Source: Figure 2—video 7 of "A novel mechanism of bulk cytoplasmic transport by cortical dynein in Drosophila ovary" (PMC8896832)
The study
The Drosophila oocyte receives mRNAs, proteins and organelles from its sister nurse cells through cytoplasmic bridges called ring canals. The authors image live egg chambers, dissected into halocarbon oil, to study how material passes between these cells and what the motor dynein does in it.

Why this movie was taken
It shows the general cytoplasm, without a label on any particular cargo, at the ring canals. Grey is bright field, in which small particles in the cytoplasm can be seen. Magenta is Sqh-GFP (myosin-II light chain), used to mark the ring canals. No knockdown is mentioned; the text places it at stage 9. The file opens with a title card. The last frame has two side-by-side close-ups labelled nurse cell-oocyte ring canal #1 and #2, each with a clock reading 120 sec. An earlier view of the whole egg chamber is likely but not confirmed. Frame interval not stated. The caption gives a 50 µm scale bar, but none is visible in the last frame. Which side is the oocyte is not labelled there.

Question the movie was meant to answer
What, if anything, do the particles in the cytoplasm do in and around the ring canals?

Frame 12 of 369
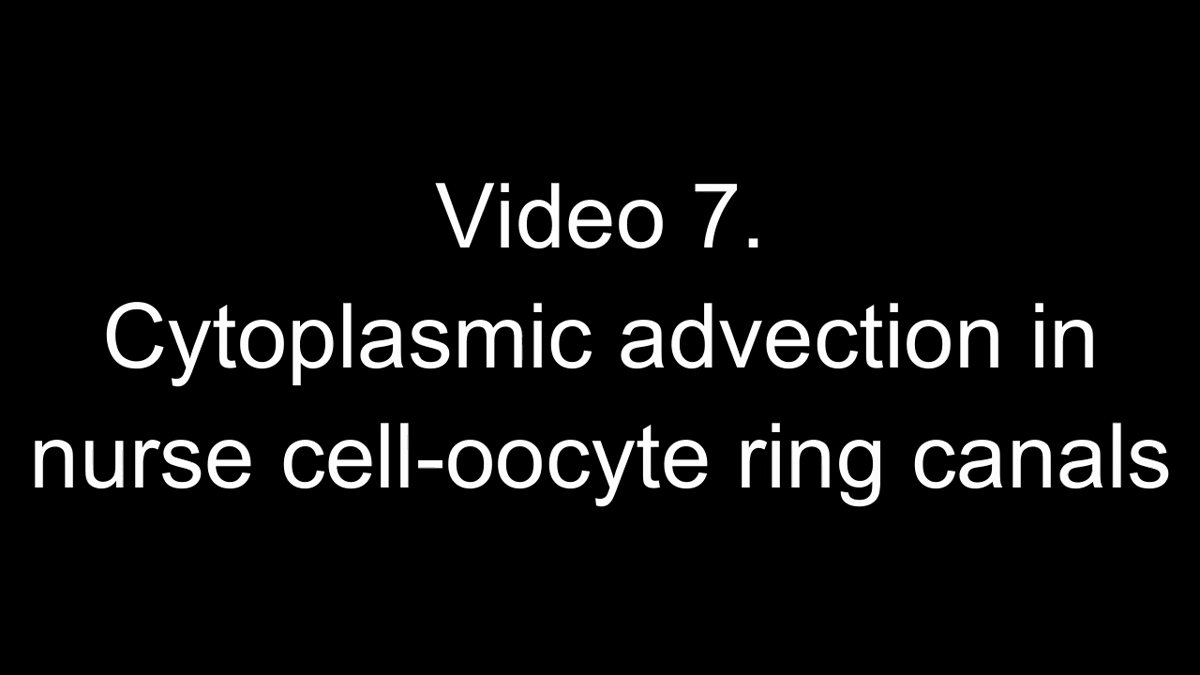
The Drosophila egg chamber is a germline cyst of sixteen sister cells, fifteen nurse cells and one oocyte, wrapped in somatic follicle cells. Incomplete divisions leave the sisters joined by ring canals, stable openings lined with actin and associated proteins; four of them connect nurse cells directly to the oocyte. The polyploid nurse cells make mRNAs, proteins and organelles, and the largely transcriptionally quiet oocyte grows on what they send.

Supply could work in two ways. Dynein could carry selected cargoes along microtubules through the canal, or the cytoplasm itself could flow, sweeping along anything suspended in it. Unlabelled particles in bright field can help separate these: bulk flow should move neighbouring particles of different kinds together in one direction, whereas individual transport should give independent, stop-and-go runs. Stage 9 matters because, in earlier work, the rapid actomyosin-driven "dumping" of nurse cells comes later, around stages 10B–11. Sqh-GFP, the myosin-II light chain, serves here to mark the canals.

The frame is only a title card, so no cell is visible and the state of the cytoplasm is still unknown. Its word "advection" is the authors' conclusion, that particles are carried by flow; the coming frames must show whether they move, which way, and how collectively.

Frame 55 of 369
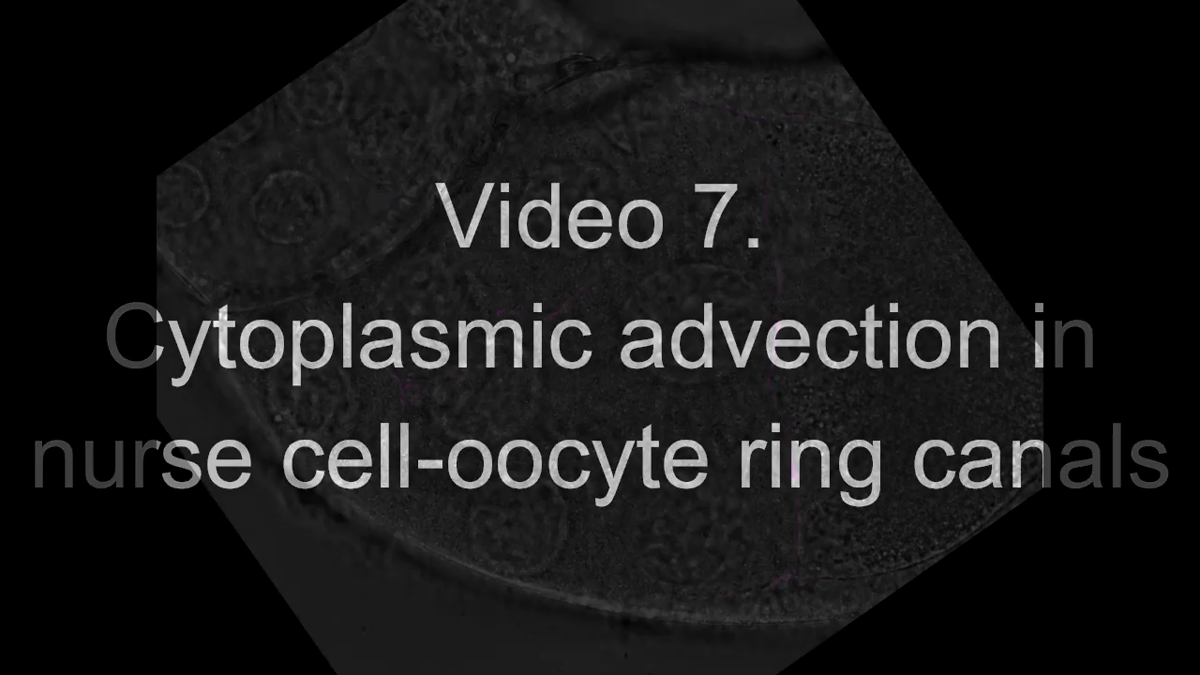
The egg chamber now comes into view, and its nurse cells still look full, with large round nuclei set in abundant fine-grained cytoplasm, as expected before dumping. Next to them lies a compartment without visible nurse-cell nuclei and packed with coarser granules. This is very probably the oocyte, and the granules are probably yolk, which in other work accumulates from about stage 8 by endocytosis of yolk proteins rather than through ring canals. That difference gives a way to tell the two sides apart at each canal.

Faint Sqh-GFP runs along the border between them, with a few brighter spots that could be nurse cell–oocyte ring canals; myosin in the cell cortex could account for the rest of the line. A neighbouring chamber with smaller nuclei, probably younger, presses against the nurse-cell end.

The image is still fading in beneath the title, so no particle motion can be judged yet, and advection remains untested.

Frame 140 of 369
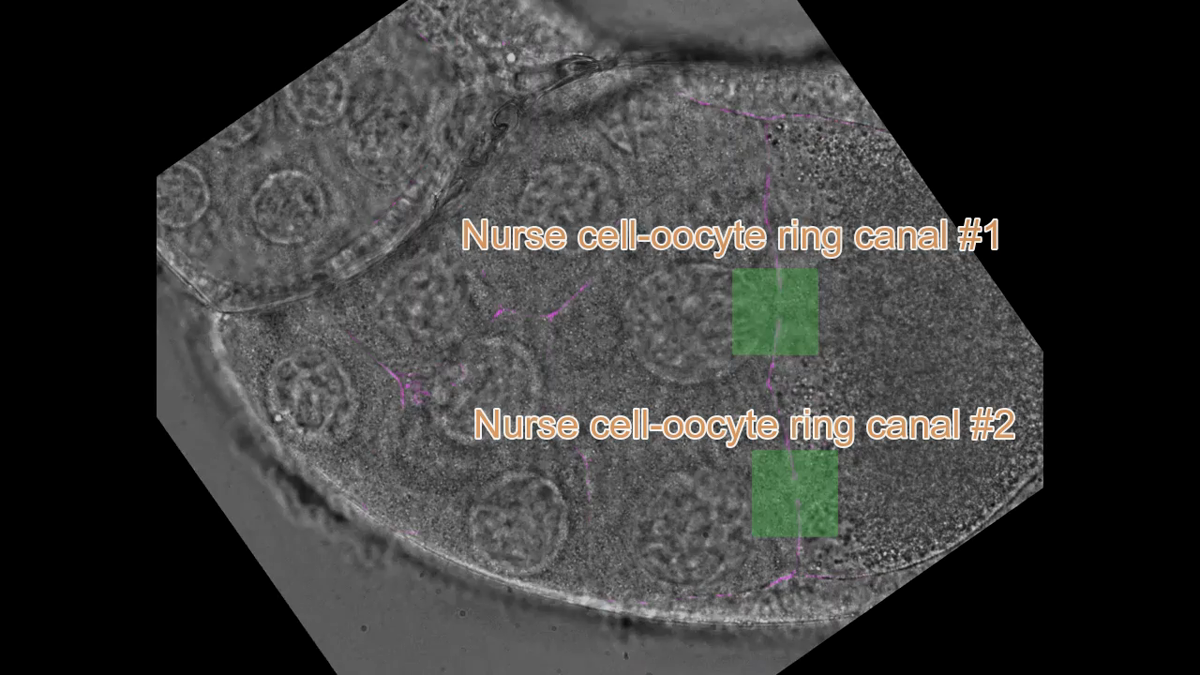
The nurse cells and oocyte meet along a cortex carrying Sqh-GFP, and the authors' labels at two places on it confirm that the granule-packed compartment is the oocyte. At canal #1 the myosin line breaks into two brighter segments with an unlabelled gap between them. This is what a ring canal cut through its middle should look like: labelled rim on either side, open cytoplasm between. That refines my earlier guess that bright spots mark canals. Canal #2 is less clearly resolved here. Short Sqh-GFP stretches deeper among the nurse cells could be further canals or cortex.

Opposite canal #1, the oocyte cytoplasm is fine-grained, while coarse, probably yolk, granules crowd to either side. Incoming nurse-cell cytoplasm could have displaced them, but a still distribution cannot show that, and uneven yolk or focus could also explain it.

Nuclei and granules hold their positions throughout, so this is probably one held image rather than evidence that the cytoplasm is at rest.

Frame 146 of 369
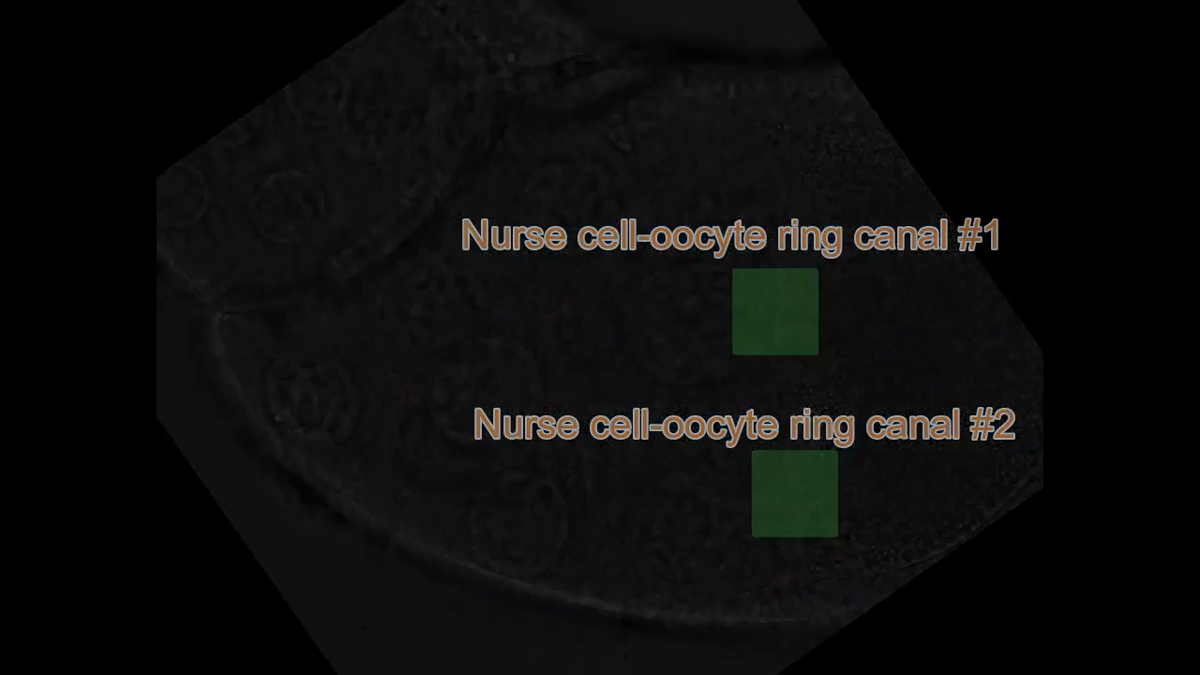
The egg chamber shows no biological change here. Nurse-cell nuclei, oocyte granules and the border between them keep their places while the whole view fades out, so the disappearing Sqh-GFP is not myosin leaving the cortex or canals, and advection is still untested.

The two marked regions each straddle the nurse cell–oocyte border, and each lies beside a different large nurse-cell nucleus. The canals therefore probably serve two separate nurse cells, since each of the four nurse cells touching the oocyte in this way normally has a single canal into it. That makes them two partly independent tests. Passage toward the oocyte at both would suggest a shared supply route, whereas differing speeds or directions would point to conditions in each nurse cell, such as its local pressure or motor activity. If the close-ups keep this orientation, the nurse-cell and oocyte sides can be carried over from this view.

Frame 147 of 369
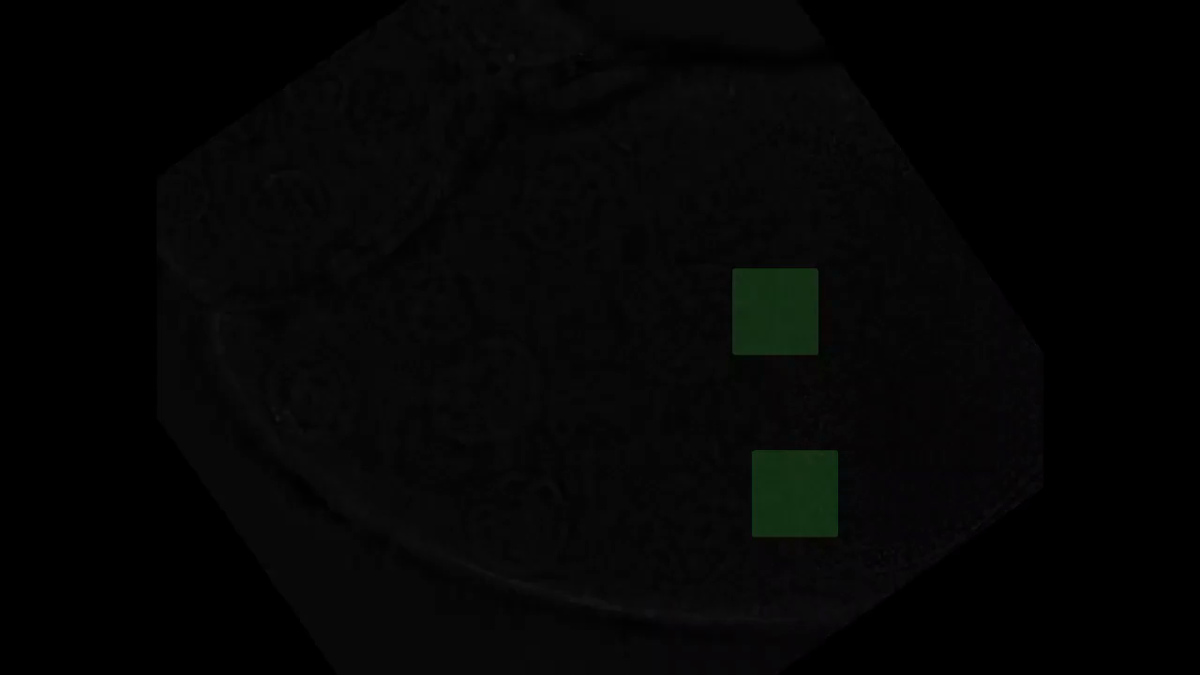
The egg chamber shows no biological change over this single-frame step. The nurse-cell nuclei and chamber outline stay in place as the overview fades further, so there is still no evidence for or against flow through the canals.

The marked regions are each no wider than a large nurse-cell nucleus, so the close-ups will probably sample only the canal and the cytoplasm just beside it. That suits the question, because a narrow opening should concentrate any flow: if nurse-cell cytoplasm is pushed through, particles should converge on the canal, speed up inside it and slow as they spread into the oocyte. Such a small view cannot show whether the whole nurse cell is losing volume, or where in that cell the driving force arises.

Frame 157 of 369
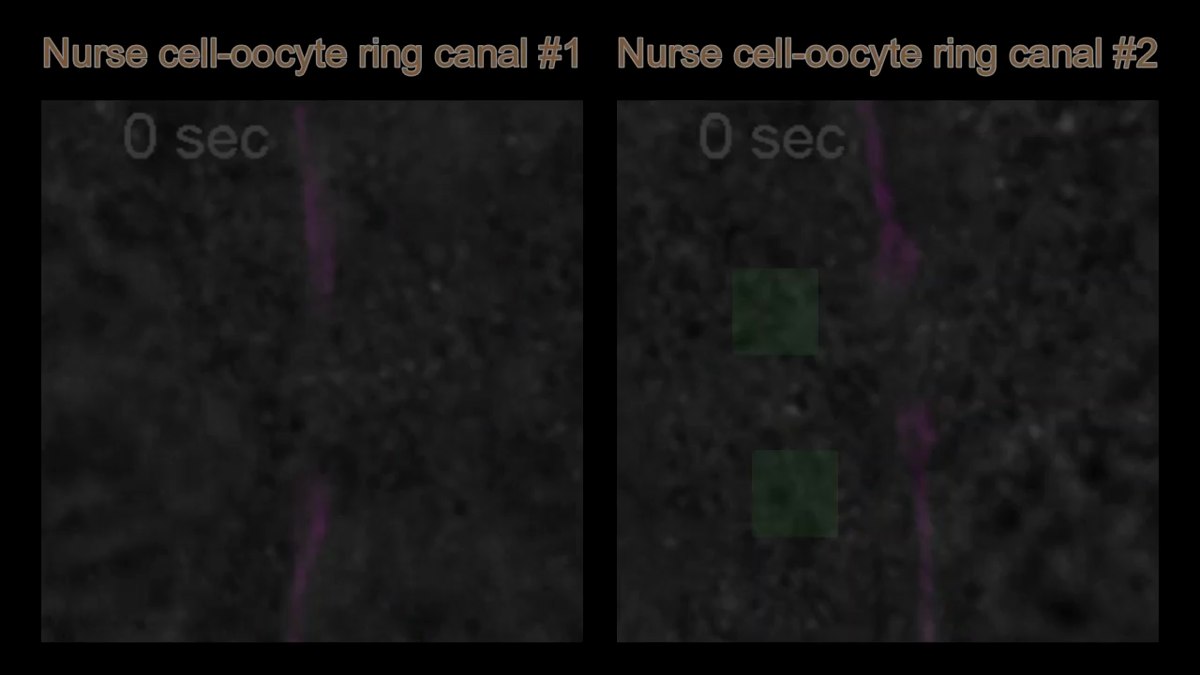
The two ring canals hold open passages between nurse cell and oocyte. At both, the Sqh-GFP-lined border is interrupted by a gap where granular cytoplasm runs without a visible barrier from one cell to the other. Canal #2, which I had called poorly resolved, now shows clear thickened myosin ends on either side of its opening, as expected where a rim is cut across.

Canal #1 has the wider gap, either because it is larger or because canal #2 is sectioned off-centre. If the difference is real, it should matter, since resistance to flow falls steeply as an opening widens.

Coarse, probably yolk, granules lie on one side of canal #2, supporting the orientation carried over from the overview. At canal #1, fine particles fill the opening and extend into the presumed oocyte side, which fits inflow but cannot prove it. Both clocks read 0 sec, so this is the starting state, and direction and speed remain untested.

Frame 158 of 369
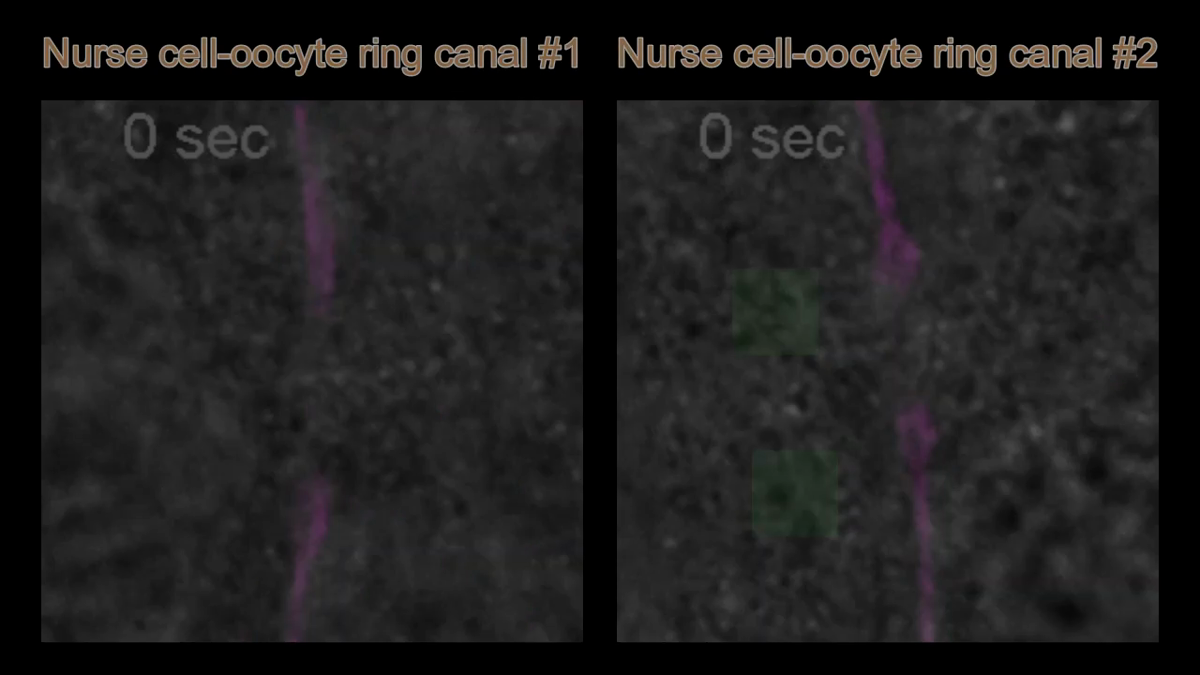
The nurse cells and oocyte show no biological change here. Both clocks still read 0 sec, particles around each canal keep their places, and Sqh-GFP brightens only because the view is fading in, so no myosin is being recruited to the rims.

Two tinted squares still lie over canal #2's cytoplasm. They sit exactly where the overview carried the authors' markers for the two magnified regions, so they are those markers fading out. They are neither a fluorescent signal nor a choice of particles to follow.

Canal #2 offers a useful comparison all the same. Some presumed nurse-cell cytoplasm lies in line with the opening, while some faces closed cortex beside the rims. If the cytoplasm drains as a passive fluid, the first should head fairly directly into the canal, and the second should bend toward it, probably more slowly at first. Particles hauled singly by motors need not keep such shared, converging paths.

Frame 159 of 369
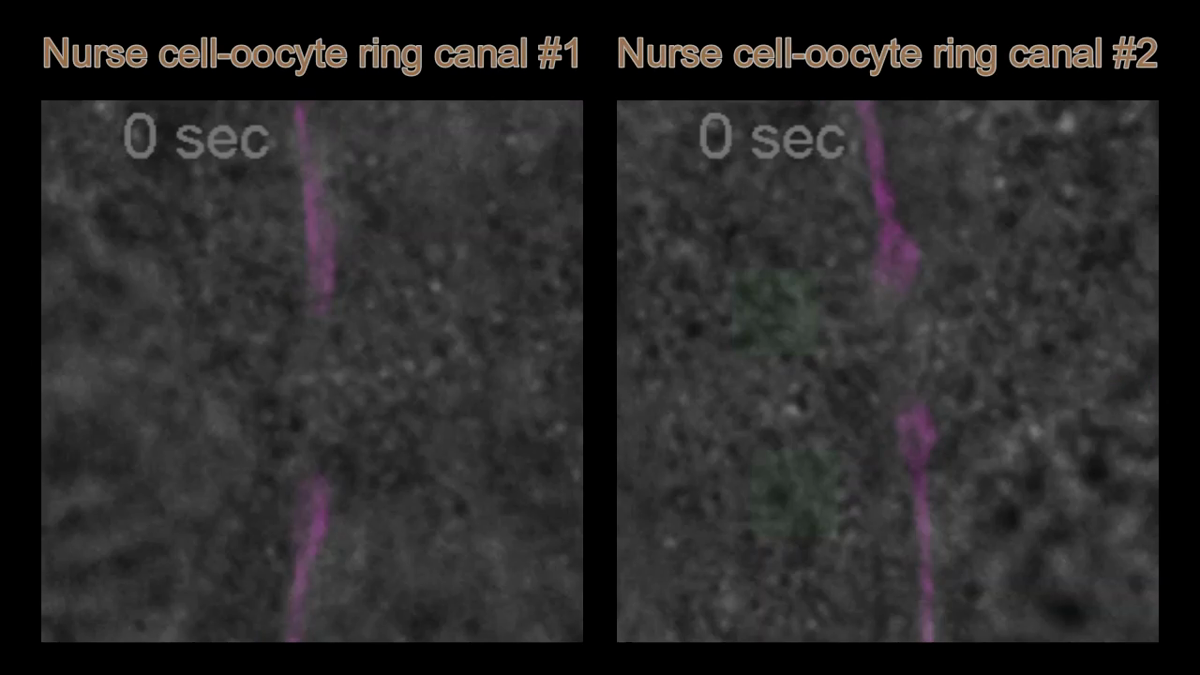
The nurse cells and oocyte show no biological change over this step. Both clocks still read 0 sec, the particles at each canal hold their places, and Sqh-GFP again brightens only with the fade-in. The overview's two region markers are nearly gone from canal #2.

At canal #1, the clearer view shows fine particles in the opening and on the presumed oocyte side, while much of the nurse-cell side looks smoother and blurred. In the overview this marked region reached over the edge of a large nurse-cell nucleus, so the smooth area is very probably that nucleus. It leaves only a narrow strip of cytoplasm between nucleus and opening, which anything entering this canal must pass through. That makes movement upstream of canal #1 harder to follow than at canal #2, where the nurse-cell cytoplasm is particle-rich throughout.

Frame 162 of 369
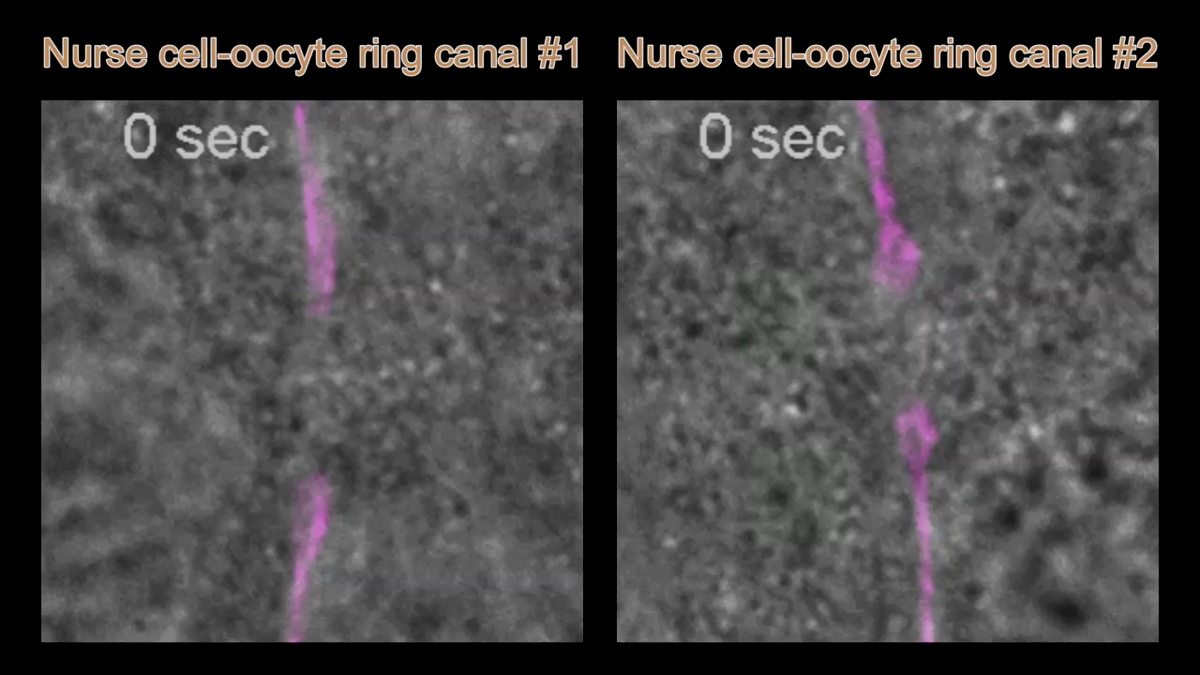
The nurse cells and oocyte show no biological change: both clocks still read 0 sec, and the particles and Sqh-GFP-lined rims keep their places as the fade-in nears completion.

The clearer view gives a better starting state. At canal #2, fine particles fill the presumed nurse-cell cytoplasm right up to the opening, including a bright cluster just upstream of it, while the coarse, probably yolk, granules stay beyond the lower rim on the presumed oocyte side. Flow toward the oocyte should carry that cluster and its dimmer neighbours through together, whereas a motor pulling a single cargo could move one and leave the others behind. The rims can serve as fixed references, so that drift of the whole egg chamber is not mistaken for transport.

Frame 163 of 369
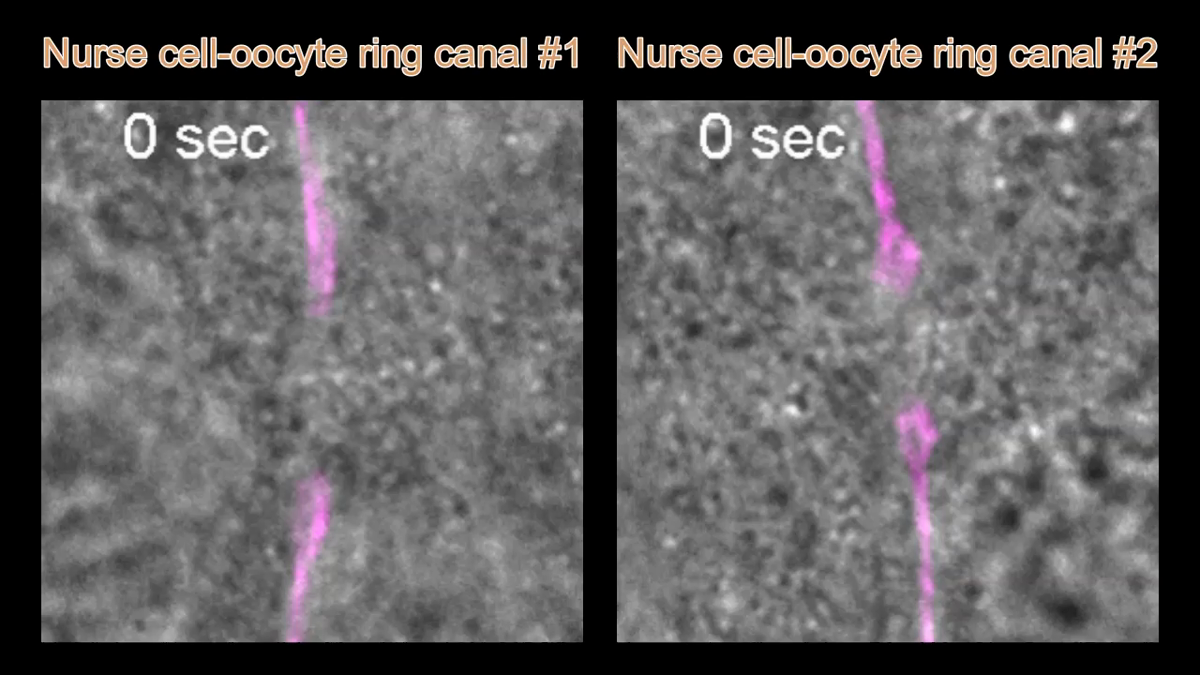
The nurse cells and oocyte show no biological change here. Both clocks still read 0 sec, the particles keep their places, and the brighter Sqh-GFP is only the fade-in reaching full strength, so flow is still untested.

At full brightness the rims can be compared better. At canal #2, the myosin line widens at each side of the opening into a compact end with a dimmer centre. The cortices of nurse cell and oocyte probably part there around the thick, actin-rich rim, with myosin outlining it. At canal #1, the myosin instead spreads into longer bands that fade toward the opening, which suggests a rim that is tilted or partly out of focus. The visible gap may therefore overstate how wide canal #1 is, and its apparent size advantage over canal #2 should not be used to predict faster flow.

